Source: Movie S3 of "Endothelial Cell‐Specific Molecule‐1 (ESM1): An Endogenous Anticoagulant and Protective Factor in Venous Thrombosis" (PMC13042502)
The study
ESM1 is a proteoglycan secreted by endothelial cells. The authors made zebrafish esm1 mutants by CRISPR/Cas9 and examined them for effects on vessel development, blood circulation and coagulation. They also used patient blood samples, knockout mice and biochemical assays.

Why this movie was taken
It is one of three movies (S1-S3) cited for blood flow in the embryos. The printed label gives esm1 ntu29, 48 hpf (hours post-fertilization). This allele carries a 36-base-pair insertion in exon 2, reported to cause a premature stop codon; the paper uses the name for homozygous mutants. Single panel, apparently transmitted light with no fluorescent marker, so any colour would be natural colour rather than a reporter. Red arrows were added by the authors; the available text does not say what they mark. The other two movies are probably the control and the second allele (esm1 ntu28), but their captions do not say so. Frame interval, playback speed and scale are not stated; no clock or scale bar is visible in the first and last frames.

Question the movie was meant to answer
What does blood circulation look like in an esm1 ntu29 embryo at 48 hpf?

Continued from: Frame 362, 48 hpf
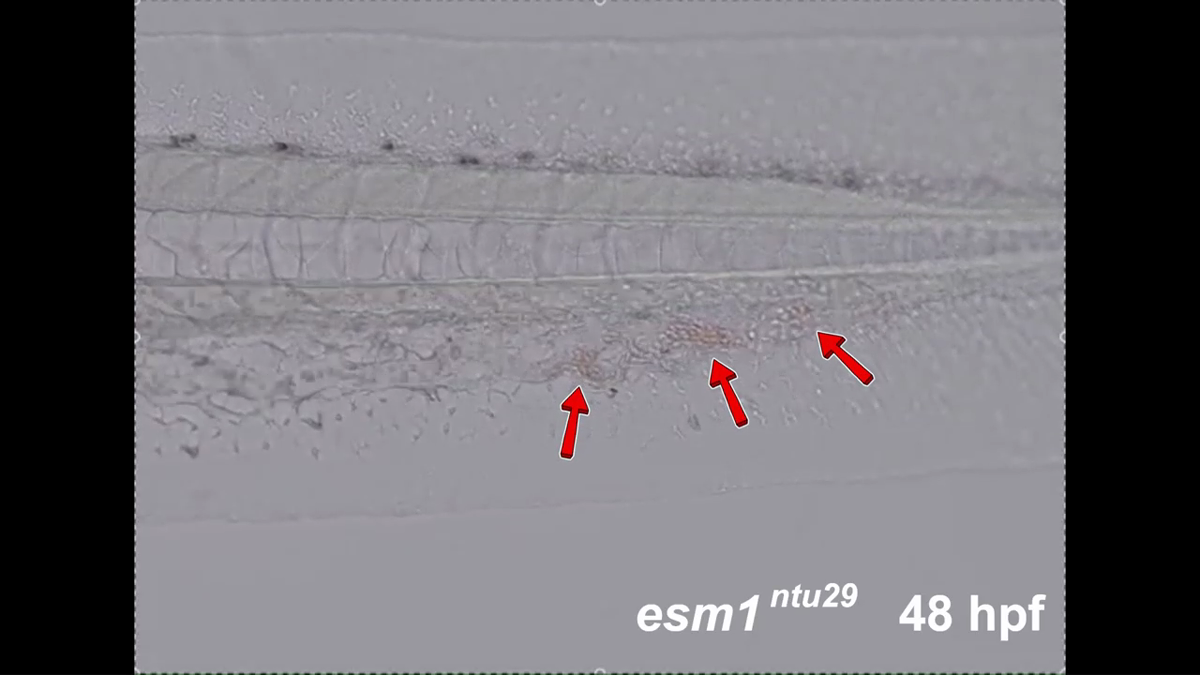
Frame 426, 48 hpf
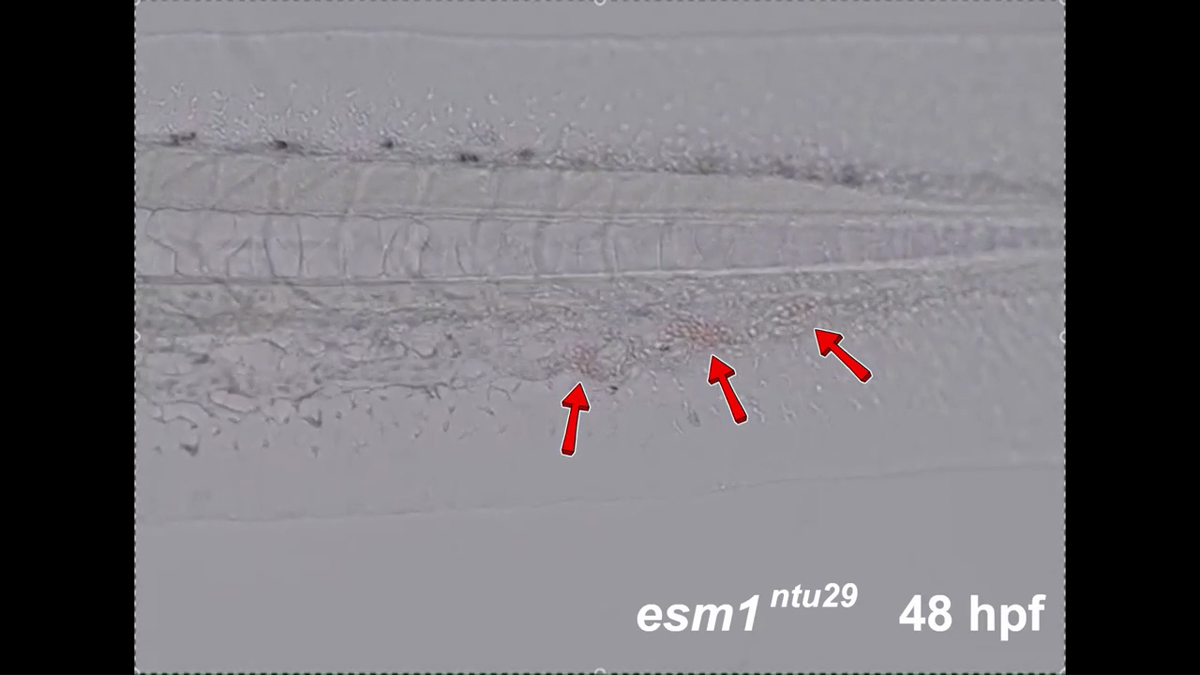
The red cells remain stalled in the ventral tail to the end, with no group draining, spreading or exchanging a visible cell with its neighbours, and the circulation beside them also lasts to the end: cells still move tailward beneath the notochord and trunkward in the ventral vein, though coarser encoding blurs them. The middle group is still a tight cobblestone that rocks in place and the trunkward one keeps its fork.

The tailmost group's rounded cells stay in the same short oblique cluster while their haemoglobin-like tint fades and returns within neighbouring frames. The cells therefore stay while the tint flickers, which fits chroma compression better than any change in haemoglobin. Missing tint is thus a poor guide to cell type: some untinted rounded cells that stay beside the groups could also be stalled red cells. The crowded strip between the trunkward and middle groups is different, because its contents keep changing, as expected of blood passing through. Stasis is therefore probably confined to small sites along an open return channel. Clotting and pooling in a side pocket remain the main explanations, with leakage less likely for the middle group.

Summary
In a 48 hpf zebrafish tail, the heart drives blood tailward through the caudal artery beneath the notochord and back through the caudal vein and its plexus. This esm1 ntu29 embryo does so throughout the movie: once the encoding sharpens, cells stream tailward in the artery and trunkward in the vein, and a continuous strip of moving cells joins the two near the tail tip. Beside this return route, three groups of haemoglobin-tinted cells stay in the ventral tail from first frame to last (about 425 frames; real duration unknown). The middle group resolves into a cobblestone of packed, rounded cells and the trunkward group into a fork. None visibly drained, grew, merged or exchanged cells. The middle group rocks in place about every 15 frames, by about a quarter of a cell's spacing, while the notochord stays still; the vein seems to surge at the same interval, so this is probably the heartbeat (some 28 beats in all). The arrows' zigzag, every 12 frames, is separate. The notochord and fin folds stay orderly.

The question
The movie answers this well for one embryo. Circulation is present, but red cells are held at three places along the returning venous channel. Frames from about 5 onward show the flow; the middle and late frames show the packing best. The clip is neither paused nor looped, so persistence is real. In the companion movies, the control embryo has the same artery-to-vein circuit without such tinted groups, and the esm1 ntu28 embryo has two marked groups held beside moving blood. That supports a link to esm1, but with one embryo per movie it does not prove it. Absolute speed and heart rate cannot be given without the frame interval, and the cause of the stasis is not visible.

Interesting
1. The stalled groups lie beside a working return channel that reaches the tail tip, so lack of supply does not explain them. They may be clots on a vessel wall or cells in side pockets that the stream does not sweep. In smarca5 mutants, red-cell clots lodge in the caudal vein plexus while most cells circulate [PMC8594921]. Confidence that flow passes them is high; in the cause, low. Image kdrl:GFP; gata1:DsRed embryos at high speed and inject a vascular tracer.

2. The middle group rocks most at its trunkward end and hardly at its tailward end, as if anchored there and open to the pulse. This favours a plug or pool coupled to a vessel over leaked blood. Confidence in the rocking is high; in the anchoring, moderate. Stop the heart reversibly to see whether rocking ends and the cells disperse, and watch whether they loosen when it restarts.

3. The red cells are packed and fixed while the axis looks intact and the heart still moves blood, so stasis need not follow gross malformation or circulatory arrest. Fibrin, red-cell adhesion or pooling could each hold them. Confidence in the packing is moderate; in a clot, low. Use a fibrinogen reporter, thrombin inhibition, cd41 imaging and esm1 rescue beside wild-type siblings.

